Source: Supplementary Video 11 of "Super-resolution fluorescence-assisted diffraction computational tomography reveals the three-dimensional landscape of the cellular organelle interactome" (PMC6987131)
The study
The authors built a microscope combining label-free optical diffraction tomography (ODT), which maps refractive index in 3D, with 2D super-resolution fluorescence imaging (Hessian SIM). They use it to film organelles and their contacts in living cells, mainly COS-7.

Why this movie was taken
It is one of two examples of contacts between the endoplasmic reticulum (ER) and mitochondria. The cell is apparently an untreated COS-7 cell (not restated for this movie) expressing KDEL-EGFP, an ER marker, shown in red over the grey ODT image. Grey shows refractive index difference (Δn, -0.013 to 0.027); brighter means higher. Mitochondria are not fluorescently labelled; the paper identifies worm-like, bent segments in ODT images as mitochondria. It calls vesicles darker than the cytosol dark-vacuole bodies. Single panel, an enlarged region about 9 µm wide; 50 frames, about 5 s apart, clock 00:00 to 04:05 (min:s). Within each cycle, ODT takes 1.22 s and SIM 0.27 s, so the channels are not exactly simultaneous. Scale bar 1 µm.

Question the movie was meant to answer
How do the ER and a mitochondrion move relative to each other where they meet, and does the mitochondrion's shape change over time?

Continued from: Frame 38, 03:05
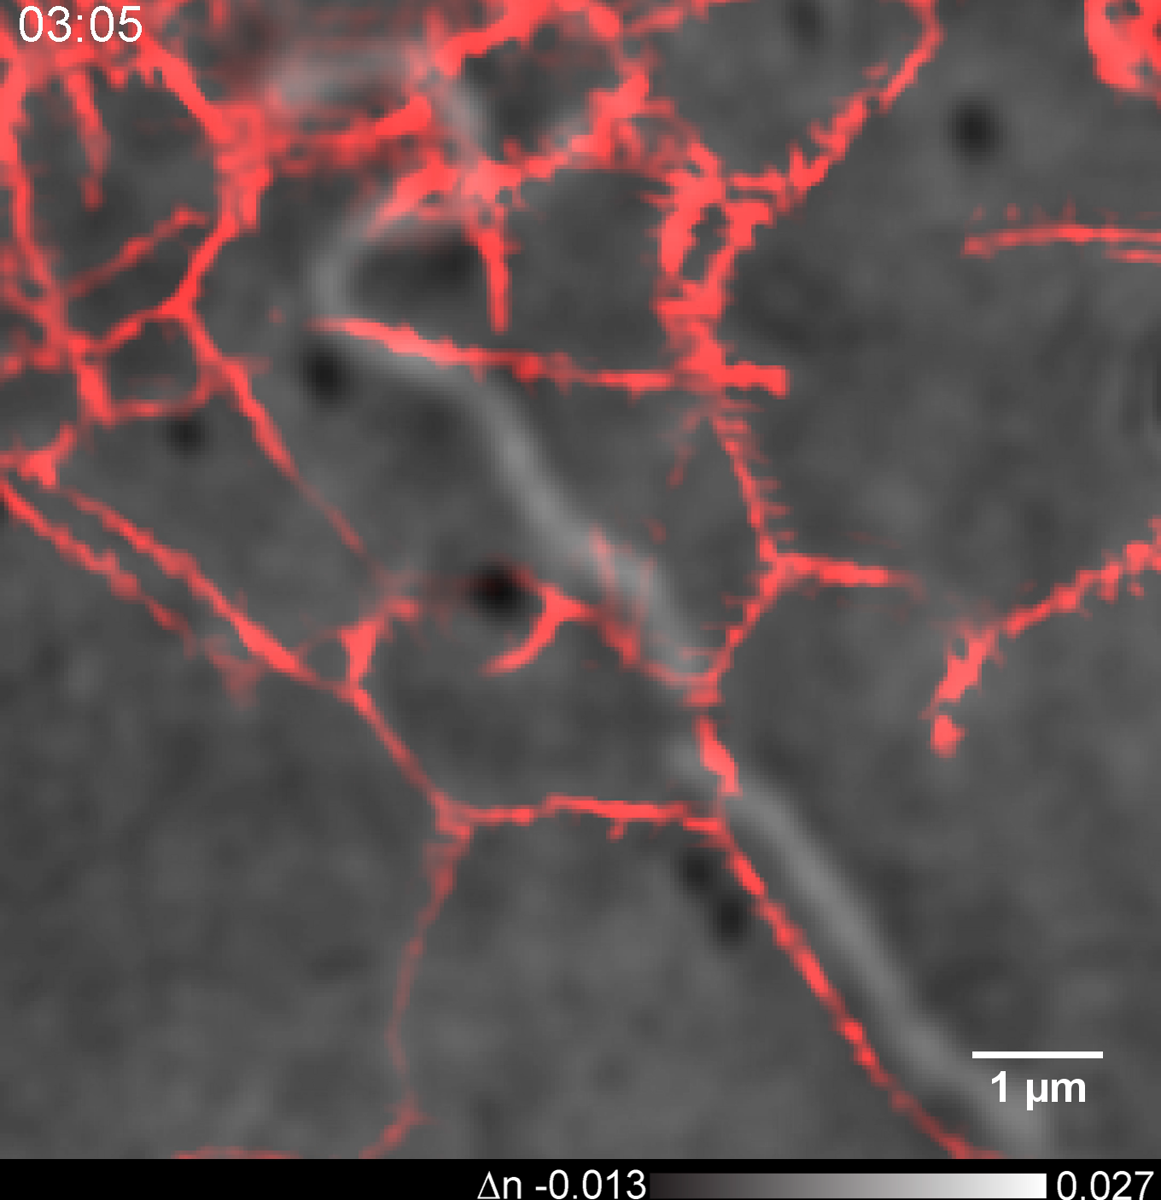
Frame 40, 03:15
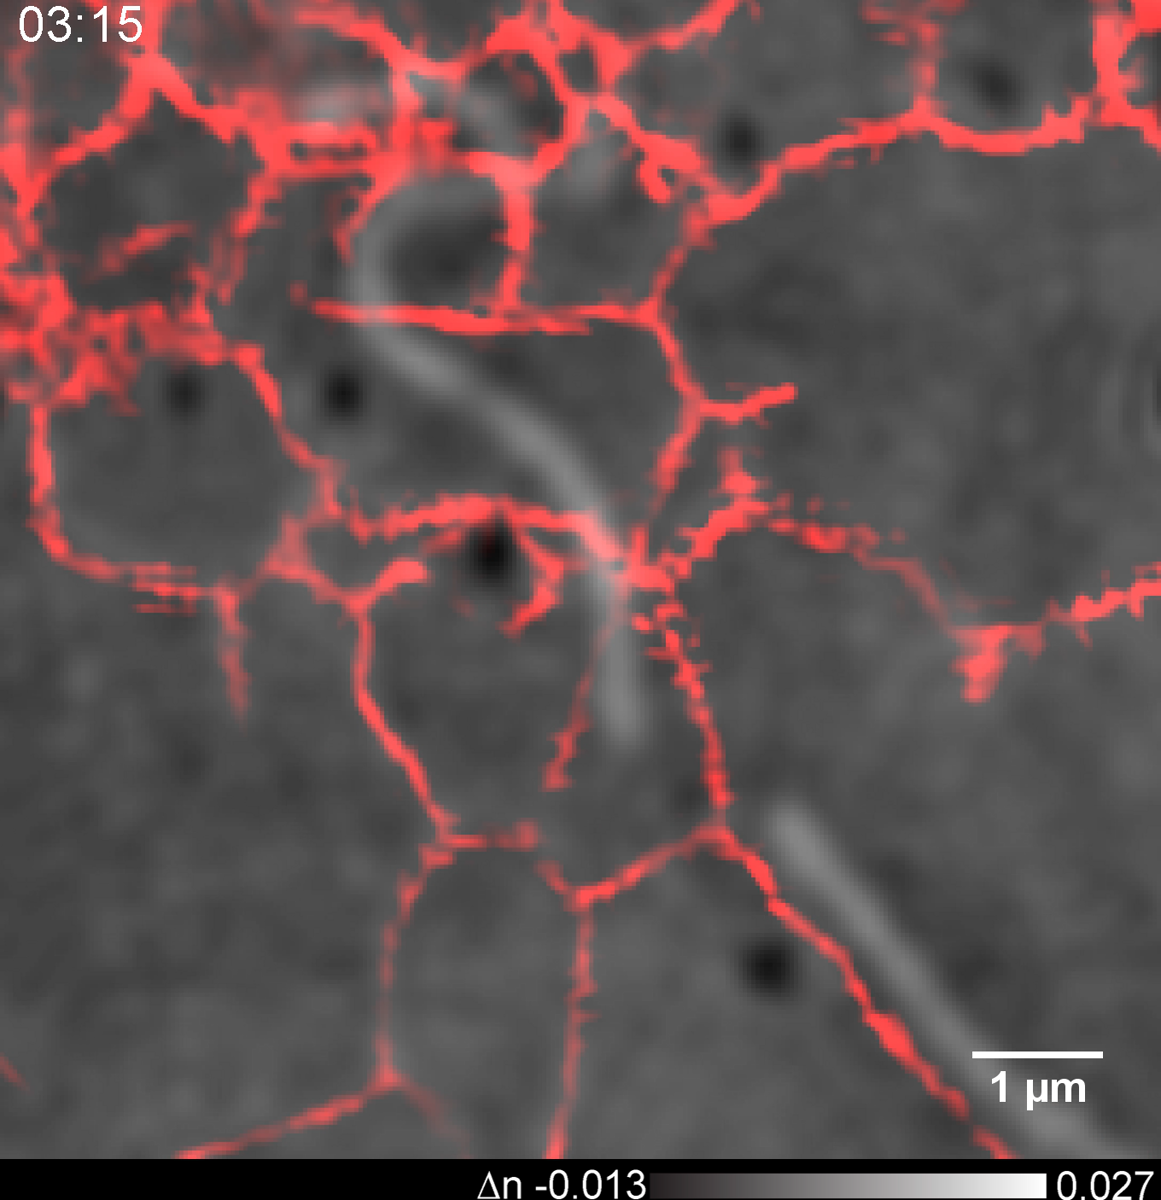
The two mitochondria now pull clearly apart, the best evidence yet that they are separate organelles. By 03:10 about 1 µm of plain cytoplasm lies between two blunt, in-focus ends, and the gap reaches about 1.3 µm by 03:15 with only an ER tubule crossing it. Their repeated encounters therefore left no visible lasting fusion.

The upper mitochondrion loses its S-bend and relaxes into a smooth arc. The ER junction that met its tip now crosses about 1 µm behind it, so ER and mitochondrion slid along each other. At the hairpin, the shoulder shifts about 0.35 µm while the ER tubule's free end stays put, reducing the hugging contact I proposed to a simple crossing. By contrast, ER beside the lower shaft shifts with it farther along, favouring coupling or a shared microtubule track, although the shaft's upper end leaves its ER junction behind.

By 03:15 the free ER stub joins that crossing tubule, probably by membrane fusion, and another tubule extends from the lower bridge by over 1 µm in 5 s.

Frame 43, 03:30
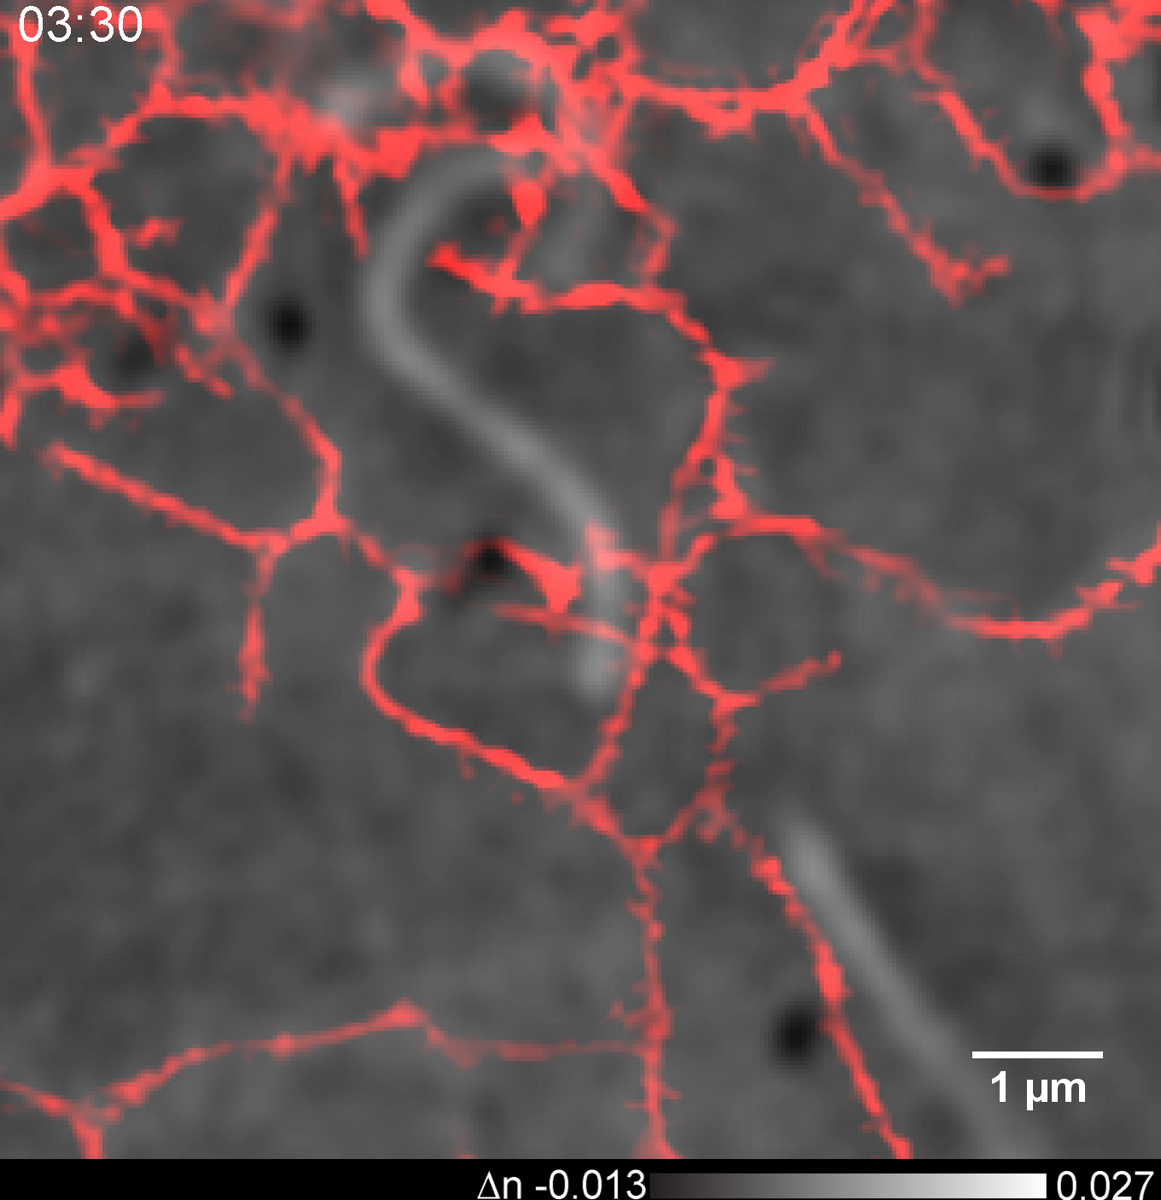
The two mitochondria draw still farther apart, mainly because the upper one retreats: its tip pulls back about 0.4 µm while the lower one's end shifts little, widening the gap to almost 2 µm. This further supports separate organelles. At the upper one's three-way junction, the side arm swings over by 03:20, its free end moving about 1 µm so that it turns back toward the shaft.

Their ER contacts behave differently. At the hairpin, the free-ended tubule still crosses the shaft at 03:20, then retracts, and by 03:30 it has left the shaft, so that crossing was not a lasting tether. Near the upper tip, ER still crosses the shaft although its tubules are rearranged. Beside the lower mitochondrion, ER and the shaft's outer part swing the same way by roughly half a micrometre or more, again consistent with coupling or a shared microtubule track.

Elsewhere, an ER polygon opens by 03:20, leaving a free-ended tubule that persists. After 03:25 the polygon between the mitochondria and the lower ER collapses; one side may have slid along its neighbour to become the new cross-link. Neither mitochondrion shows division.

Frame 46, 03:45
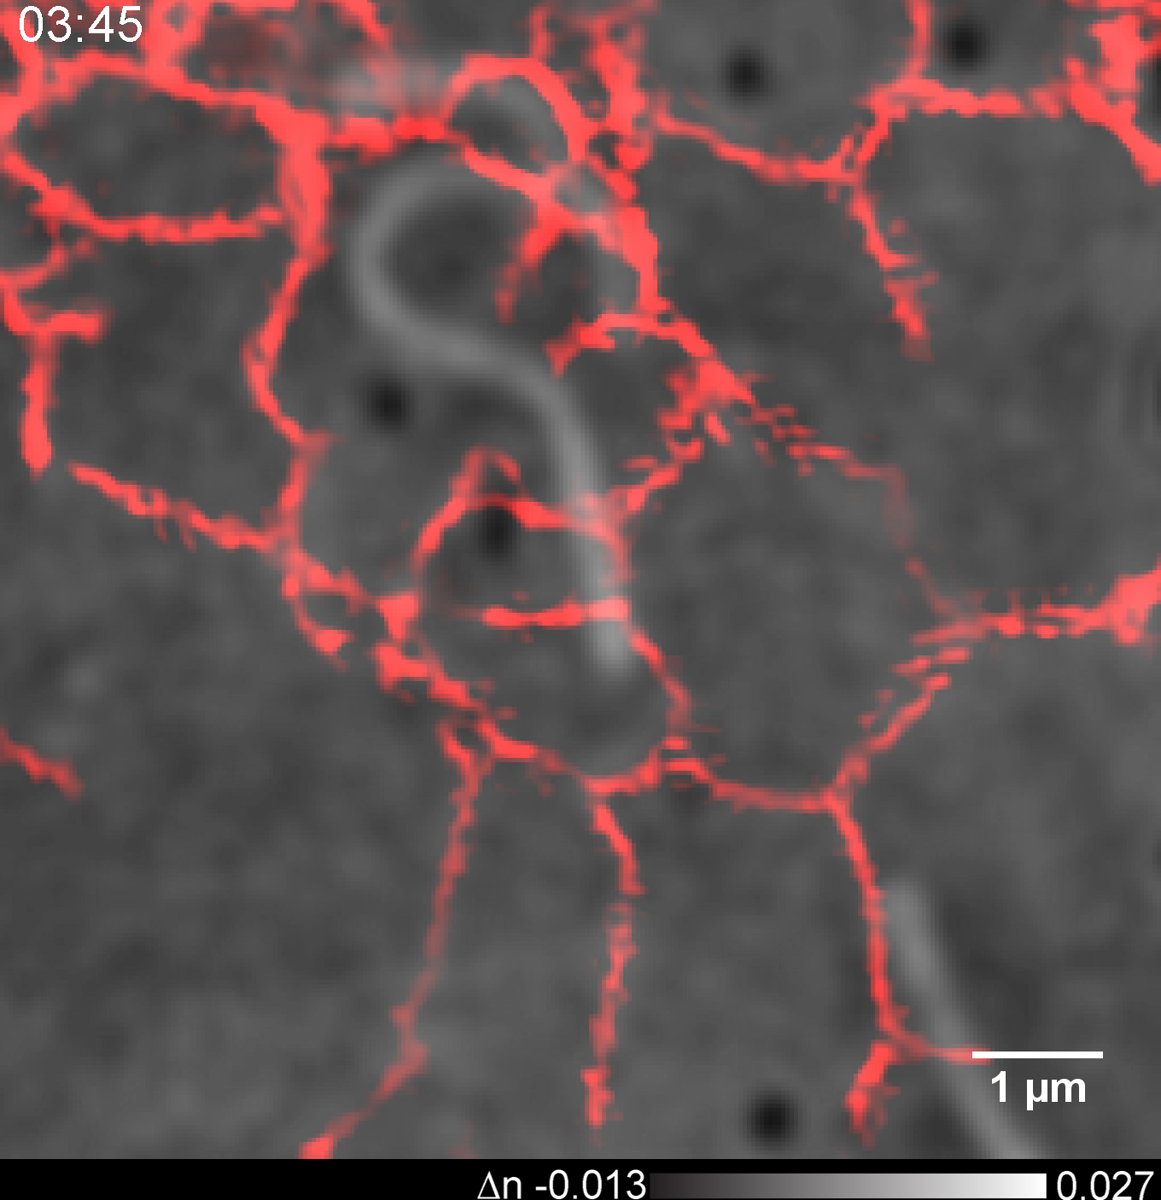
The upper mitochondrion coils more tightly while its tip stays nearly anchored. After 03:35, its open S becomes a rounded hook and the shaft below bends sharply, but the tip shifts only about 0.3 µm. This suggests compression between the tip region, where ER crossings persist despite rebuilding, and the ER-rich far end. The side arm has lengthened to more than 1 µm and shows a clear free end by 03:40. Beneath the ER, hook, rod and arm still meet at one point as the hook tightens, which supports one branched mitochondrion, although a neighbour lying across the hook's end is possible.

The lower mitochondrion's end retreats almost 1 µm, mostly after 03:35, widening the gap to about 2.7 µm. The ER tubule beside it shifts the same way by a similar distance, again supporting coupling or a shared microtubule track, and by 03:45 a short ER branch reaches across the shaft.

Between the two mitochondria, a free-ended ER tubule present since 03:30 joins the neighbouring network by 03:45, probably by membrane fusion, closing a large polygon. Neither mitochondrion visibly divides.

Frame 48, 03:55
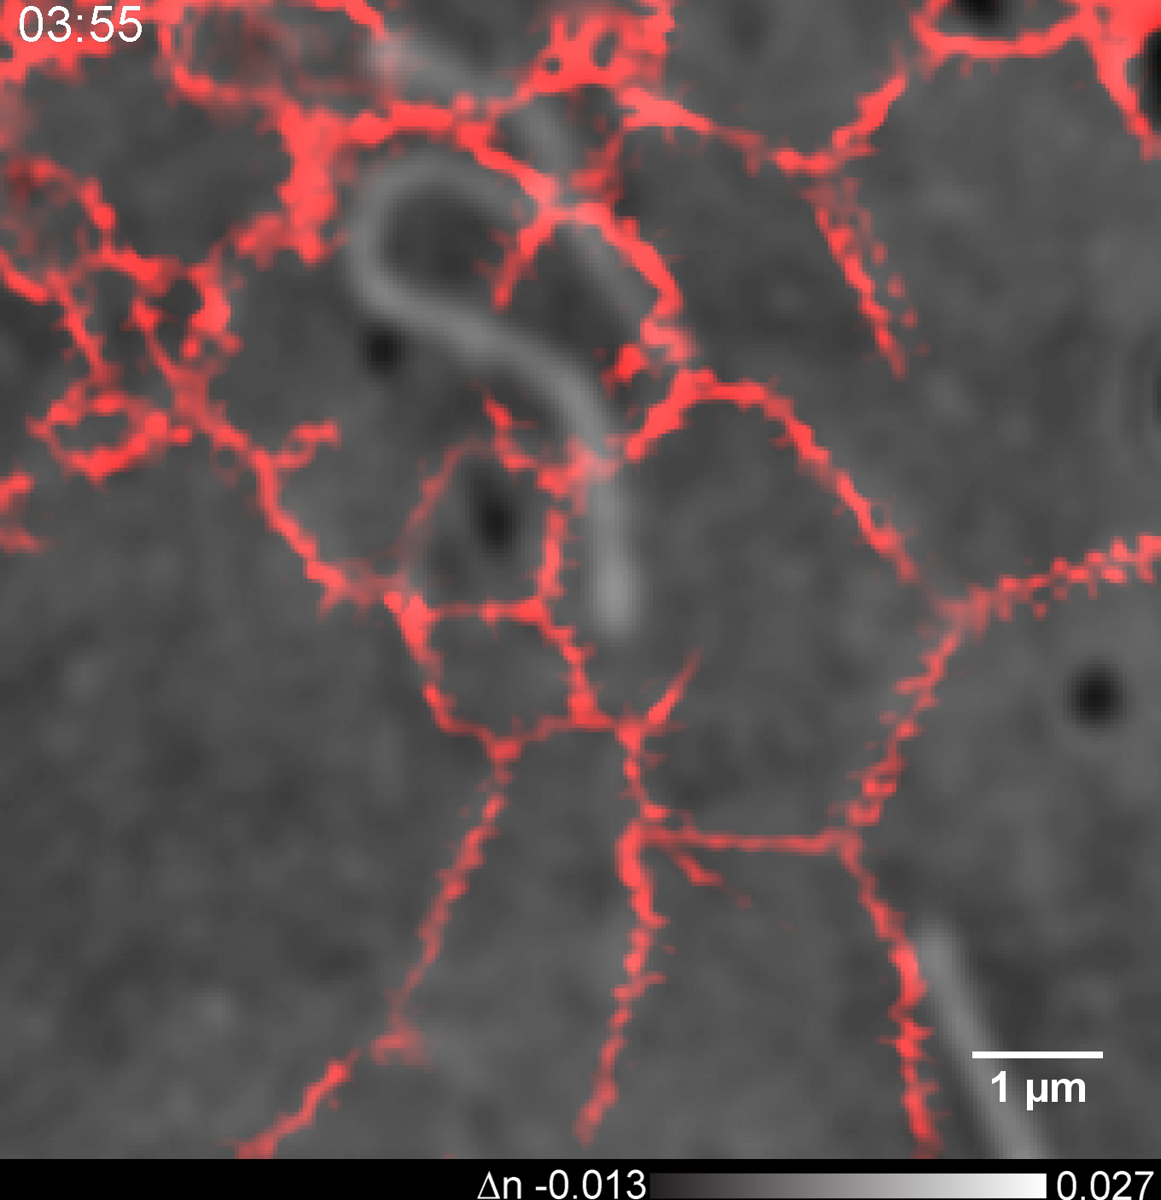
The upper mitochondrion shortens its reach as its hook flattens, and one ER contact retreats with it. Its tip draws back about 0.3 µm, and the ER crossing behind it shifts the same way, staying roughly 1.2–1.4 µm from the tip. This supports tethering there. By contrast, the ER crossing nearest the tip has slipped off by 03:50, so the tip was probably not anchored by that contact as I suggested.

By 03:55 the rod and side arm line up as one straighter stretch, and the hook's end runs into its side beneath the ER. The three arms have kept a common meeting point as each changed direction, which favours a branched mitochondrion over a passing neighbour, though overlap cannot be excluded.

The lower mitochondrion's end withdraws about 0.4 µm, mostly after 03:50, widening the gap to roughly 3.4 µm. ER still flanks this shaft, but the branch across it is gone by 03:50, so that contact was brief.

The ER link that closed the large polygon persists and straightens, while a long tubule left of the hook is lost, leaving a stub.

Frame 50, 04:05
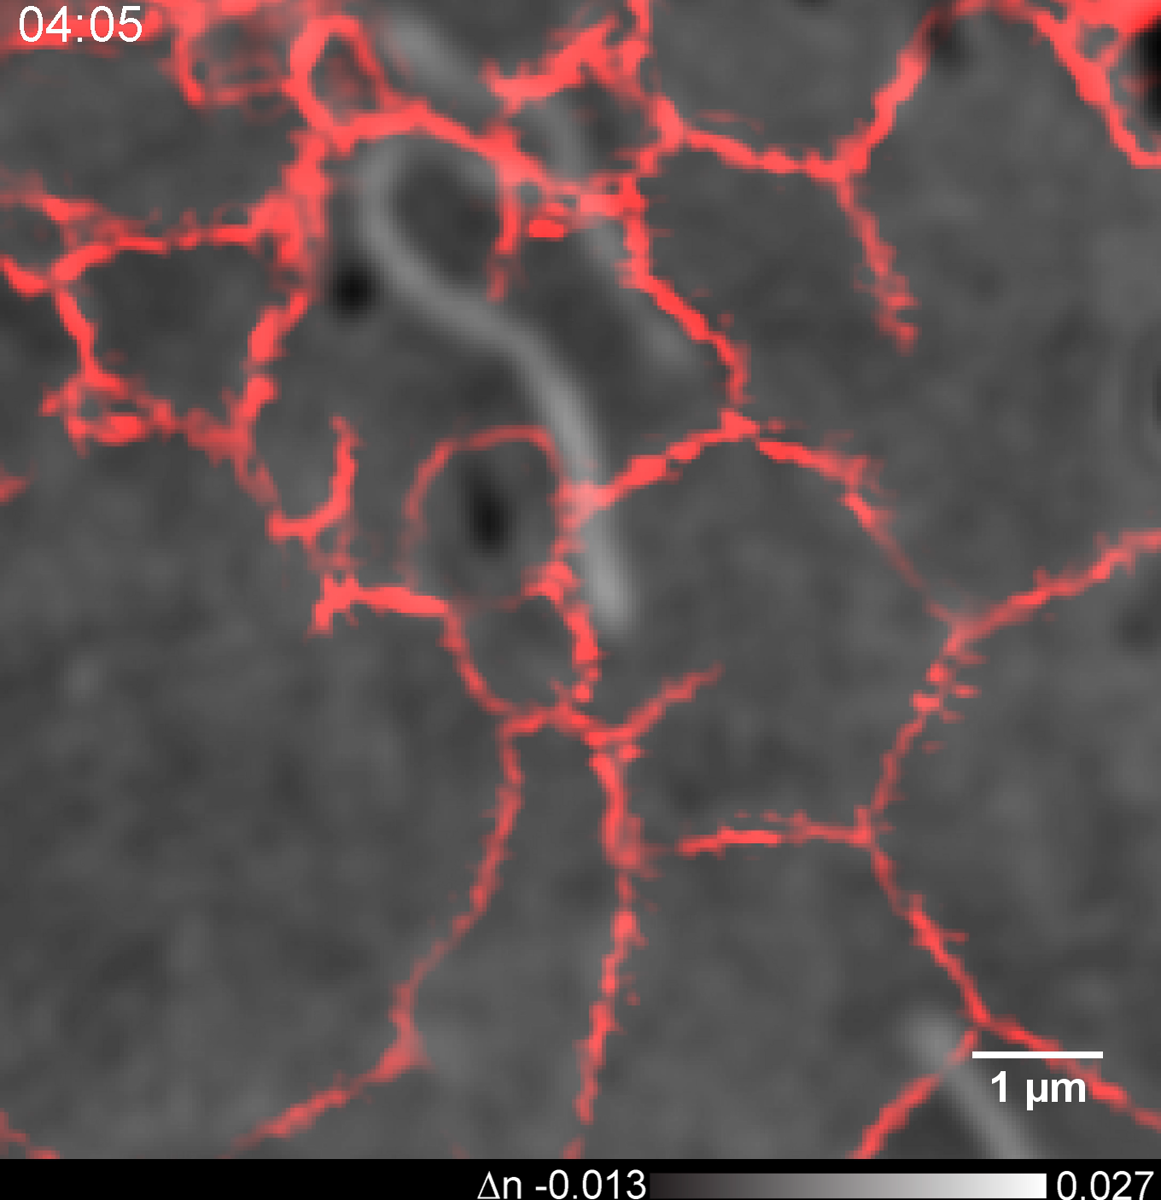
The upper mitochondrion releases its bend while the ER rewires around both mitochondria. The hook holds its shape through 04:00, then the shaft below swings into a gentler S by 04:05 while the tip barely moves, consistent with relaxing compression. A dark-vacuole body beside the bend shifts about half a micrometre in the same step, perhaps dragged along. The ER crossing behind the tip persists but moves about 0.3 µm closer to it, so the tether I inferred is not rigidly fixed along the shaft.

The lower mitochondrion's end withdraws another 0.7 µm, mostly by 04:00, widening the gap to about 3.9 µm. Its flanking ER tubule becomes a fork whose arm crosses near that end, so the parallel association was long-lived but not permanent.

The ER closes into a more rounded ring around the other, nearly stationary dark-vacuole body. Across the movie, mitochondria bend, slide and meet without proven fusion or division, while ER contacts range from brief crossings to repeatedly remodelled associations.

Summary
The ER continually rebuilds its tubular network while mitochondria bend and slide through it, probably driven by motors on microtubules. At 00:00 a mitochondrion reads as one thread, almost 7 µm from tip to loop and continuing about 2 µm beyond, with several ER crossings. The loop opens into a nearly plain tubule at 00:30 and re-forms by 00:35, so it is probably curled rather than swollen. By 00:30 a side branch appears beside an ER crossing, and it later reads as the upper shaft's own end. The ER-wrapped neck beside it stays denser than cytosol through 01:40 and is lost at 01:45. The lower shaft then slides at roughly 1 µm per 5 s while keeping its length (02:00–02:10). The two ends meet repeatedly (02:10, 02:40, 02:50) without visible lasting fusion. Clear cytoplasm parts them from 03:10, and the gap reaches about 3.9 µm by 04:05. The upper mitochondrion passes through loop, hairpin, hook and S shapes and is probably three-armed. Throughout, ER tubules extend, retract and join, and polygons open and collapse within seconds. Some mitochondrial crossings vanish within one or two frames, while other contact sites persist as their tubules are rebuilt.

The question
The movie answers partly. Mitochondrial shape clearly changes: the nearly straight thread of 00:00 becomes an S at 03:05, a hook at 03:45 and a gentler S at 04:05. Relative movement is mixed. ER and mitochondrion move together at the upper rod's end (by 01:15), at the upper shaft's retreating end (01:45–01:55) and along the lower shaft (02:55–03:45). They slide past each other at the lower ER bridge (02:00–02:10) and behind the upper tip (03:05–03:15). Joint movement could reflect tethers or shared microtubule tracks. Overlap of 2D ER fluorescence with refractive index cannot resolve a 10–30 nm membrane gap, and the two channels are not exactly simultaneous.

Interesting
One thread becomes two at an ER-wrapped neck. It shows no break through 01:40; at 01:45 the neck's signal falls to cytosol level and the upper end recoils about 0.4 µm. Before the branch appears, the shaft has no thicker stretch that would betray two overlapping mitochondria. ER-marked division after a pull, as seen in other COS-7 cells (PMC10998583), is the leading reading, with moderate confidence; abutting ends remain possible. Labelled Drp1 plus photoactivated matrix GFP would test continuity before separation.

Mitochondrial ends meet repeatedly without staying joined. I am confident of close approach, but not of membrane contact. Brief "kiss-and-run" fusion or simple passing could explain it; matrix-GFP transfer, with and without mitofusins, would distinguish them.

ER repeatedly encloses one dark-vacuole body (00:00, 04:05), opening and re-closing as the body drifts roughly 1.5 µm over four minutes, so my "nearly stationary" holds only over short intervals. Enclosure is clear, but clear space inside the ring at 04:05 argues against tight contact all round. It may be ER contact with an endosome-like organelle, or chance confinement. Endolysosomal markers, VAP depletion and comparison with randomized positions would test this.

